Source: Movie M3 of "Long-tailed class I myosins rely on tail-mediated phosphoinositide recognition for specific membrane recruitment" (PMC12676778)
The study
The authors ask how myosin-1 isoforms, motors that can bind both actin and membrane lipids, are directed to particular membranes. They combine lipid- and filament-binding assays with live imaging of Dictyostelium discoideum AX2 cells.

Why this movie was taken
It films fluid uptake (macropinocytosis) in starved cells treated with LY294002 (20 µM in the text), a PI3-kinase inhibitor used to lower the membrane lipid PI(3,4,5)P3. Five confocal panels, each showing different cells with one green-displayed marker; left to right: myosin-1C, myosin-1D, actin (F-actin), CRAC-PH (reporter for PI(3,4)P2 and PI(3,4,5)P3) and TAPP2-PH (reporter for PI(3,4)P2). White arrowheads mark macropinocytic events. There is no untreated panel. The clock (min:sec) runs from 00:00 to 00:09 over 20 frames. Scale bar 5 µm.

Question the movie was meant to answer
With PI3-kinase inhibited, where is each marker in the cell, at the cell edge, around forming or internalised vesicles, or in the cytoplasm, and does this change during the film?

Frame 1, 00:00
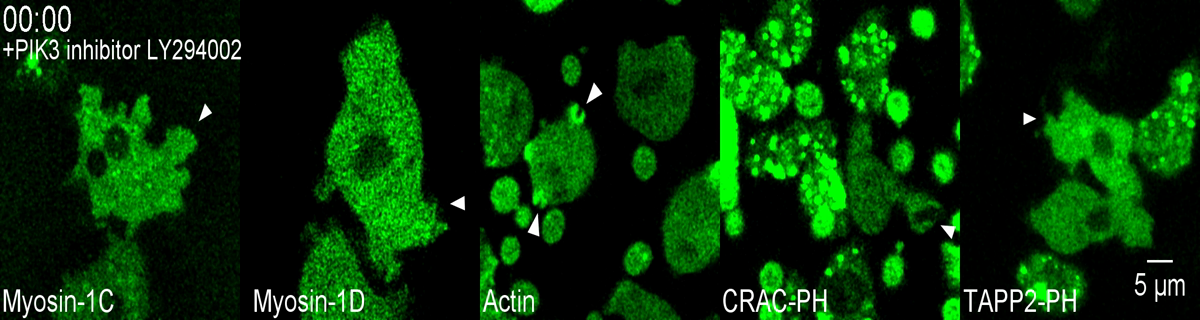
Dictyostelium amoebae drink by raising an actin-driven ruffle that curls into a cup and seals around fluid. In untreated cells, PI3-kinases build a PI(3,4,5)P3 patch that marks the cup interior, SCAR/WAVE and Arp2/3 drive actin assembly around its rim, and after closure a 5-phosphatase converts the lipid to PI(3,4)P2. Long-tailed myosin-1s carry an actin-binding motor and a tail that binds acidic lipids, with a second actin-binding site, so either partner could bring them to the cup. LY294002 tests this by lowering the 3-phosphorylated lipids.

At the start, the cells can still organise actin at the cortex: one cell carries a small, actin-rich C-shaped cup at its edge, a second, two-pronged marked site, and a third, unmarked patch on its flank, each about twice as bright as its cytoplasm. Myosin-1C and myosin-1D are mostly cytosolic and excluded from the rounded nuclei or vacuoles, with no clear enrichment at the marked protrusions. TAPP2-PH is likewise diffuse, as expected if PI(3,4)P2 is scarce. The marked CRAC-PH cell surrounds a dark space, possibly a forming cup or vesicle, but its dim signal could simply be thin cytoplasm. The free oval bodies, about 4 by 6 µm and one with a small bud, look like yeast, and the intense granules inside neighbouring cells may be digestive compartments, so I would not read either as lipid-rich membrane. Without an untreated panel, loss of recruitment cannot be measured here.

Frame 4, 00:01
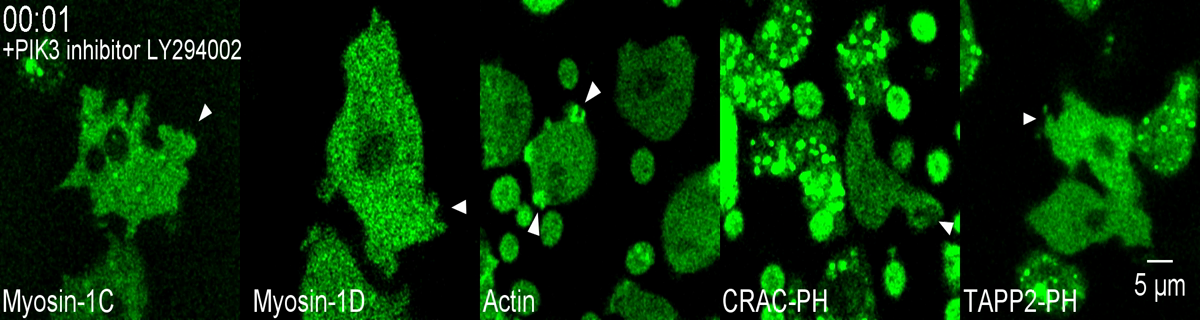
The CRAC-PH cell appears to be closing its cup. The dark space in its side arm shrinks, and the cytoplasm on its outer side, thin and broken at first, now surrounds it. This strengthens the reading of a fluid-filled cup over merely thin cytoplasm, although one optical section cannot prove that the membrane has sealed or rule out a shift in focus. CRAC-PH does not collect along the lining as the space narrows, and its signal there matches the rest of the cytoplasm. That fits low PI(3,4,5)P3 and PI(3,4)P2, and suggests that the cell can still reshape membrane around fluid without a detectable patch of these lipids.

Actin stays concentrated at both marked cortical sites while the C-shaped structure changes outline, so filaments are probably still assembling there. The marked myosin-1C lobe curls beside a deepening notch, and the myosin-1D ruffle changes shape, but neither motor shows lasting enrichment. TAPP2-PH remains diffuse.

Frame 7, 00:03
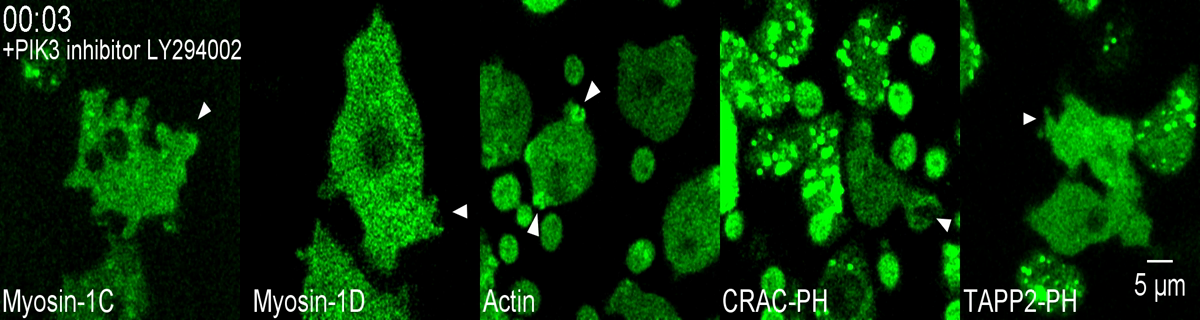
The CRAC-PH cell reopens its cup instead of completing closure. The wall that had enclosed the dark space a second ago thins on its outer side into a slender, looped arm with gaps, and the space persists. The cup lip may have drawn back, or the wall may have moved through the optical section. CRAC-PH still does not outline the lining, so no reporter-detectable 3-phosphoinositide patch accompanies this reshaping.

Actin remains the only marker clearly concentrated at its marked sites. At the upper one, the arms of the C-shape draw together into a small, nearly closed ring around a darker centre, consistent with filaments surrounding a narrowing cup, though sealing is not shown. Actin assembly can thus probably remain focused despite the inhibitor.

Myosin-1C and myosin-1D still fill their moving ruffles at about cytoplasmic levels, and TAPP2-PH stays diffuse. The actin and the myosins are in different cells, so this cannot show that actin-rich cups lack these motors.

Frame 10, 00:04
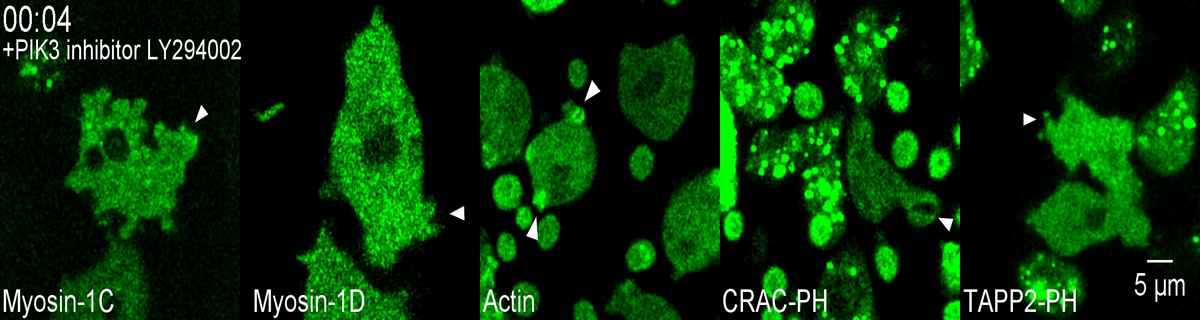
The CRAC-PH cell has gathered its looped arm into a more rounded, continuous wall around one dark space, so cup formation is again moving toward enclosure after the ambiguous, gapped outline a second ago. The wall could still be open above or below this optical section. CRAC-PH stays at about cytoplasmic level along it, even now that the lining is well outlined. A strong patch of PI(3,4,5)P3 or PI(3,4)P2 should stand out here, so this strengthens the case that the cell is reshaping membrane with little of either lipid.

Actin remains concentrated at both marked sites, and the small upper ring persists with little further narrowing. Filaments are therefore being maintained or turned over there, probably by Arp2/3-driven assembly, without visible completion of uptake.

The myosin-1C and myosin-1D ruffles make only small shape changes and gain no lasting rim of motor. TAPP2-PH also remains diffuse, including in its slender marked protrusion.

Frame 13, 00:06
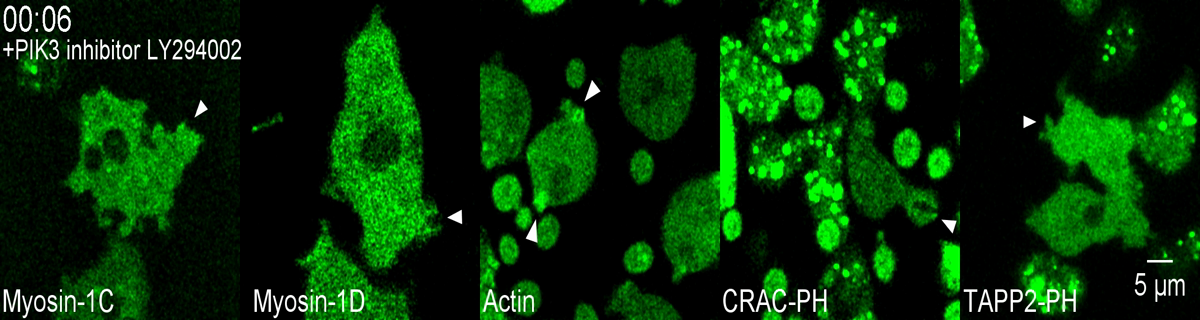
The CRAC-PH cell is steadily shrinking the space inside its rounded cup, from about 5 to 1.5 µm² in section over a second and a half. That fits a cup narrowing or a vesicle losing volume, but tilt through the optical section could look the same, and sealing is still not shown. CRAC-PH gains no bright lining as the space narrows; the wall stays only about a fifth brighter than the cell body, so the lack of a distinct PI(3,4,5)P3 or PI(3,4)P2 patch now spans several shape changes.

Actin stays concentrated at both marked sites. The upper ring, about 2.3 µm across, still keeps a small darker centre, so its cup has narrowed without visibly collapsing. The unmarked flank patch of the same cell fades from almost twice to about one and a half times cytoplasmic level. Filaments can therefore disperse within seconds under the inhibitor, and the marked sites are probably being maintained by continued assembly.

Myosin-1D and TAPP2-PH remain diffuse, even as the small myosin-1D ruffle curls around a notch. The marked myosin-1C lobe is slightly brighter than the cell interior, without a sharp rim.

Bright granules in the neighbouring CRAC-PH cells shift relative to one another, so many are probably mobile intracellular compartments rather than loose debris. Their contents remain unknown.

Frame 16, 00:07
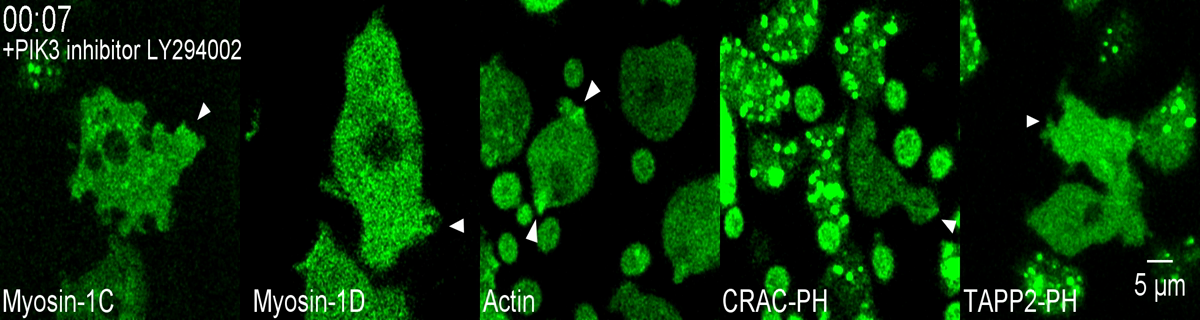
The CRAC-PH cell nearly eliminates the dark space in its cup: the slit persists at first, then becomes small and faint by the end, leaving an almost solid lobe. The cup may be closing, collapsing without uptake, or leaving the optical section; no separate vesicle moves inward to settle this. CRAC-PH still forms no bright lining, so even this late narrowing proceeds without a distinct PI(3,4,5)P3 or PI(3,4)P2 patch.

Actin now closes in at both marked sites. The upper ring holds its dark centre at first and then compacts into an uneven patch, beside a bulge that contains actin only at about cytoplasmic level. The lower site, two-pronged at the start, has narrowed to a pointed wedge. The unmarked flank patch is almost gone, so actin foci in one cell have different lifetimes.

The myosin-1D ruffle extends a thin outer wall across its notch and rings a small dark space, resembling a tiny cup, yet the motor stays near cytoplasmic level along the wall. TAPP2-PH remains diffuse, and the marked myosin-1C lobe stays only about 10 to 15% above the cell interior.

In a CRAC-PH neighbour, two bright granules draw together into one mass. They are probably compartments being transported and clustered, but the image cannot distinguish close contact from membrane fusion.

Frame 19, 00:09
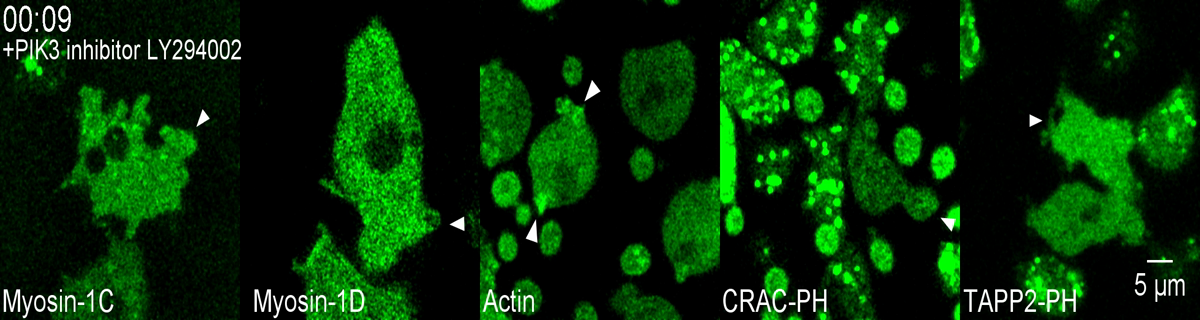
The TAPP2-PH cell now raises a cup-like fold of its own: a thin wall arches around a small dark space beside the marked protrusion, with no bright PI(3,4)P2 lining. Under the inhibitor, then, a cell can still throw membrane around fluid without a detectable pool of this lipid. The myosin-1C cell adds nothing new, because its panel has returned to its opening images; its fingers, deep notch and bending lobe are those of 00:00 to 00:01, not fresh protrusion.

The CRAC-PH lobe stays nearly solid on its neck, with no separate vesicle. Its signal is about a quarter above that of the cell body but spread through the lobe instead of drawn along its edge, which fits thicker cytoplasm in the section better than a lipid patch. Uptake remains unproven.

The myosin-1D ruffle keeps its small ring, without motor enrichment. Actin stays focused at both marked sites, and a small dark centre shows again in the upper one, so its filaments had not permanently collapsed into a solid patch.

The clustered granules in the CRAC-PH neighbour separate briefly before touching again, which favours contact, or overlap in depth, over fusion.

Across the film, only actin is strongly concentrated at its marked sites. The cells thus still fold membrane with little detectable lipid signal, and the myosins may need those lipids for recruitment, but an untreated comparison is needed to test that.

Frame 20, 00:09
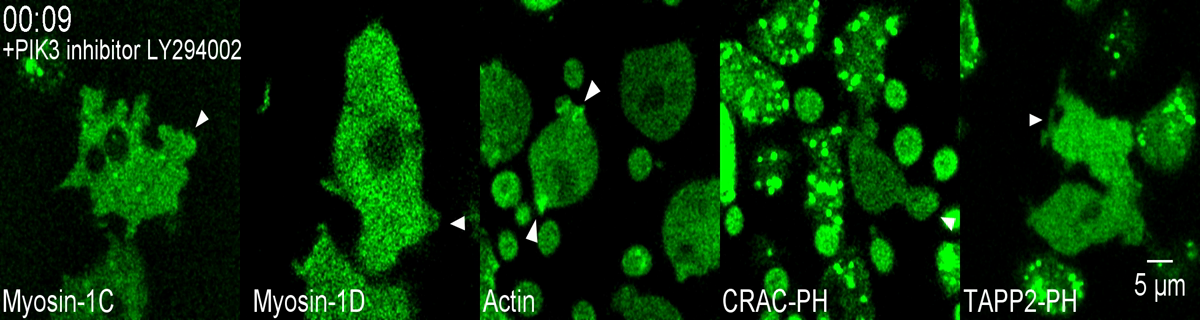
The cells have largely held their shapes over this last fraction of a second, so the film ends without a demonstrated uptake event. The CRAC-PH lobe stays solid and joined to the cell body by its neck. No dark space reopens and no vesicle moves inward. The lobe is now about 40% brighter than the cell body, but diffusely, with no line of reporter along its edge, so I would read thicker cytoplasm in the section before a lipid patch. A newly closed vesicle would probably have left a dark fluid-filled space, although a small one could shrink or leave the plane, so collapse of the cup or its movement out of the optical section remains at least as likely as uptake.

The myosin-1D cell's curled ruffle looks flatter and its small dark space is hard to see, as if the fold is retracting or tilting away, still without motor enrichment. Actin stays focused at both marked sites, the lower one as a pointed wedge, and TAPP2-PH remains diffuse in its thin fold. The myosin-1C panel is still replaying its first second and adds no new evidence.

In the CRAC-PH neighbour, the clustered granules again show a notch between two lobes, which favours separate compartments in contact over complete membrane fusion.

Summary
Dictyostelium amoebae drink by raising an actin-driven ruffle that folds into a cup. In untreated cells, PI(3,4,5)P3 marks the cup interior and is converted to PI(3,4)P2 after sealing. With PI3-kinase inhibited, these cells still fold their edges. Actin stays concentrated at two marked sites: a C-shape at 00:00 narrows to a ring about 2.3 µm across that keeps its dark centre to 00:06, compacts at 00:07 and shows a small hole again by 00:08, while a two-pronged patch becomes a wedge. A third, unmarked patch disperses, mostly between 00:04 and 00:07. The CRAC-PH cell wraps a side arm around a dark space that closes in section at 00:01, reopens by 00:03, is enclosed again by 00:04, shrinks steadily and is gone by about 00:07, leaving a solid lobe on a neck. No vesicle moves inward, so collapse or a focus shift is as likely as uptake. Myosin-1D and TAPP2-PH form small folds without enrichment. The myosin-1C panel repeats its opening frames from 00:08, so it reports only the first 7 to 8 seconds.

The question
The movie answers this partly. Myosin-1C, myosin-1D, CRAC-PH and TAPP2-PH are mainly cytoplasmic, without a sharp rim at the cell edge or around cups. Two small changes occur: the marked myosin-1C lobe rises to about 15% above the cell interior by 00:07, and the CRAC-PH lobe from 10 to 20% to about 40% above its cell body at 00:09, both diffusely. Actin differs, with persistent cortical foci at about twice cytoplasmic level. In the paper's separate untreated movie, myosin-1C edges its cups at 30 to 40% above the interior, CRAC-PH draws a narrow lining up to 70% above cytoplasm, and TAPP2-PH rings vesicles. Loss of recruitment under the inhibitor is therefore supported for these markers, though in few, different cells. It is less clear for myosin-1D, whose enrichment is modest even there. Markers around internalised vesicles cannot be judged, because none is shown forming.

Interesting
Actin remains focused although the lipid reporters, in other cells, show no patch. Ras or SCAR/WAVE signalling may organise it: cells lacking Ras-activated PI3-kinases still form active-Ras patches with SCAR at their edges (PMC5154761). The dispersing third patch suggests that the two others are actively maintained. The lower one lies beside yeast-like bodies, so an attempt at particle uptake is possible. I am confident of the foci, but not of the cause. Imaging actin, active Ras and CRAC-PH in the same cells before and after inhibitor would test this.

The CRAC-PH cup loses its space without yielding a vesicle (00:04 to 00:09). Inhibited cells may start cups but fail to seal them; mutants lacking all five type-1 PI3-kinases keep Ras domains yet form no macropinosomes (PMC7614961). My confidence is low, with one cell in one optical section. Fluid-phase dextran and fast volumetric imaging would distinguish sealing, collapse and tilt.

Bright granules fill neighbours in the myosin-1C, CRAC-PH and TAPP2-PH panels, and some occur in the untreated movie, so they are probably not specific to one reporter or to the inhibitor. With yeast-like bodies around, they could be autofluorescent or digestive compartments. Two in a CRAC-PH neighbour cluster by 00:07 but part again, which argues against fusion. I am moderately sure they are intracellular and unsure of their identity. Unlabelled controls and lysosomal dyes would help.

